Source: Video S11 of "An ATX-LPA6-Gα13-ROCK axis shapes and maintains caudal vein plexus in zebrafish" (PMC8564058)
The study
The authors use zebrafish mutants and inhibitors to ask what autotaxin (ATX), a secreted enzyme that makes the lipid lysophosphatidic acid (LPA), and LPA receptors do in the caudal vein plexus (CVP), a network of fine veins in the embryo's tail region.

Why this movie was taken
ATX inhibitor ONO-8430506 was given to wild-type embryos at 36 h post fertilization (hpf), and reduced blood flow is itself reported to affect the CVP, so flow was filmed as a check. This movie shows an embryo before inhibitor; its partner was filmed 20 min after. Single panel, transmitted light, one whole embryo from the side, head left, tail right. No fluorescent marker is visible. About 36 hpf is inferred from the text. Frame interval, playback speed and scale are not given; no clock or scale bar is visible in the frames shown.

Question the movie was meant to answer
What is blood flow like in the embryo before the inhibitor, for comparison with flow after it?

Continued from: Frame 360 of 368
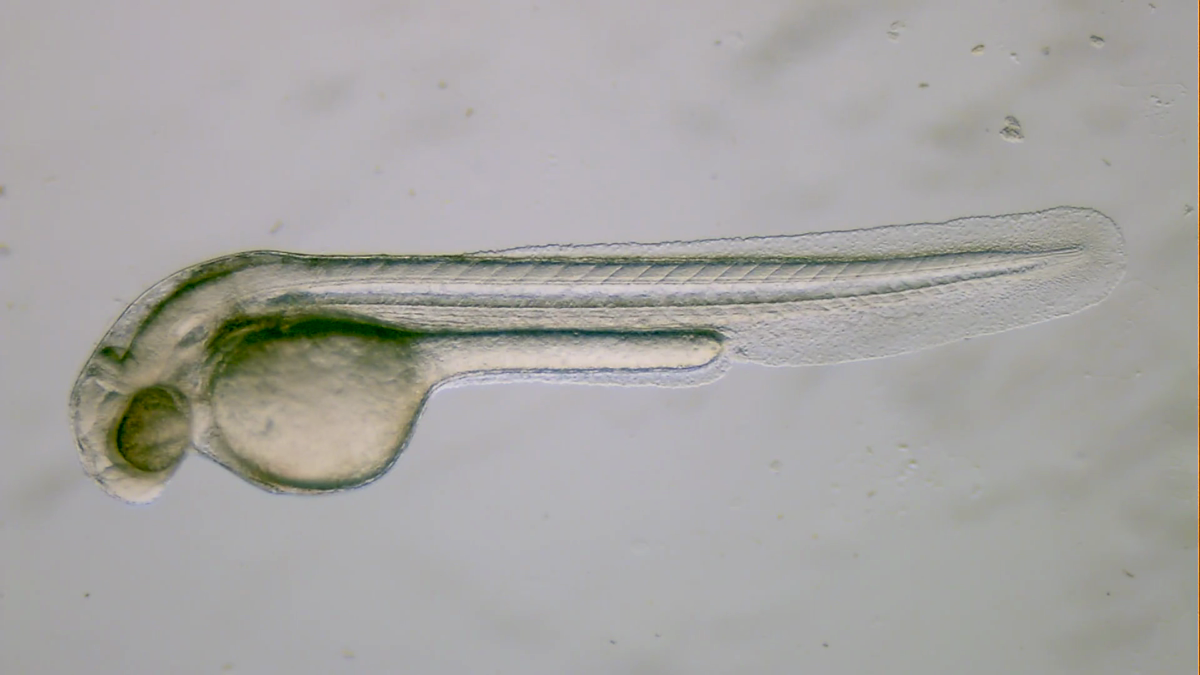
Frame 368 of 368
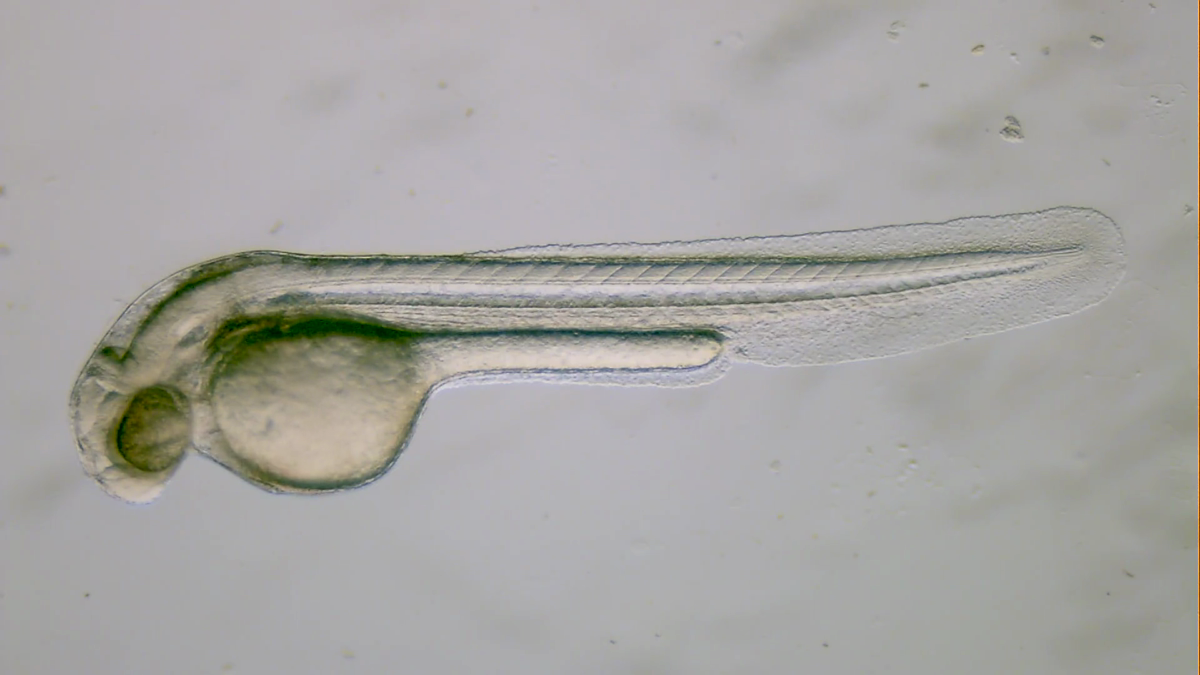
The movie closes with the heart still beating, the chamber flattening once more around frame 367, and with blood still moving tailward in the aorta and headward in the veins. The dark fleck on the yolk keeps its place and the trunk muscle is still.

Before inhibitor, then, this embryo has a regular heartbeat and a perfused caudal vein plexus. If flow is similar 20 minutes after the drug, early circulatory failure would become a less likely cause of any plexus defect, leaving more room for loss of LPA signalling in the vessel wall or neighbouring tissue. It would not prove that route, and one embryo cannot show how much flow normally varies between siblings.

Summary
In this embryo, probably about 36 h old, the heart drives a complete blood circuit throughout the movie. A dome-shaped chamber between the eye and the yolk fills, darkens with blood and flattens about every 11.5 frames: 32 contractions, at intervals of 11 or 12 frames, with no skipped beat. It is probably the ventricle, judged from timing.

Red cells move tailward in the dorsal aorta, turn back before the tail tip, and move headward through the caudal vein plexus and cardinal vein. Blood along the lower yolk margin drifts toward the heart. Aortic cells surge and slow with each beat, whereas flow in the plexus and cardinal vein is steadier. Plexus cells advance roughly one muscle-segment length per beat. Flow exerts force on the plexus endothelium and helps shape it, so a drug that weakened pumping could imitate loss of LPA signalling.

The body stayed intact and the muscle made no visible twitch. Real elapsed times are unknown because the frame interval is not given.

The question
Before the inhibitor, blood flow is present, regular and complete: it reaches the plexus and returns to the heart. The evidence is the repeated flattening of the chamber (for example frames 9, 20, 55, 182 and 367) and the opposite movement of red cells in aorta and veins from beginning to end, while the notochord beside them shows no such movement. If the movie plays at 25-30 frames per second in real time, the heart rate would be about 130-156 per minute; published means at 27 °C are 106 at 24 h and 137 at 48 h (PMC13262856). Absolute speeds cannot be given without scale and timing, and local sharing of flow among plexus channels is only coarsely visible.

In the partner movie, taken as Video S12, red cells still run tailward in the aorta and headward in the plexus and cardinal vein, covering similar distances per frame in the veins. Its beat takes about 12.5 frames, some 8% slower if both have the same frame rate. So circulation had not failed by then, but cooling, handling or the drug could explain a small slowing.

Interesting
First, the pulse is strong in the trunk aorta but weak in the plexus and cardinal vein. The small channels probably damp it, so plexus endothelium may sense nearly steady shear. I am fairly sure of the difference, unsure of the cause. High-speed imaging of labelled red cells from aorta to plexus would test it.

Second, the plexus carries blood unevenly: red-cell movement is clearer in the ventral than in the dorsal channel. The dorsal channel may receive less blood, or its cells may show less contrast. At about this stage the plexus is being divided by a flow-dependent process (PMC5378338), so following the same channels with a vessel and red-cell reporter would show whether the weaker one is lost.

Third, a dark fleck on the yolk stays in place while blood moves nearby. It could be a slow or stationary macrophage, or a feature of the yolk itself. I am fairly sure it is not carried in the blood, but unsure what it is. A macrophage reporter filmed for an hour would test this. The eye is also only lightly pigmented, so melanin may have been suppressed or the embryo may be younger than inferred; treatment records and staging by head–trunk angle would separate these.

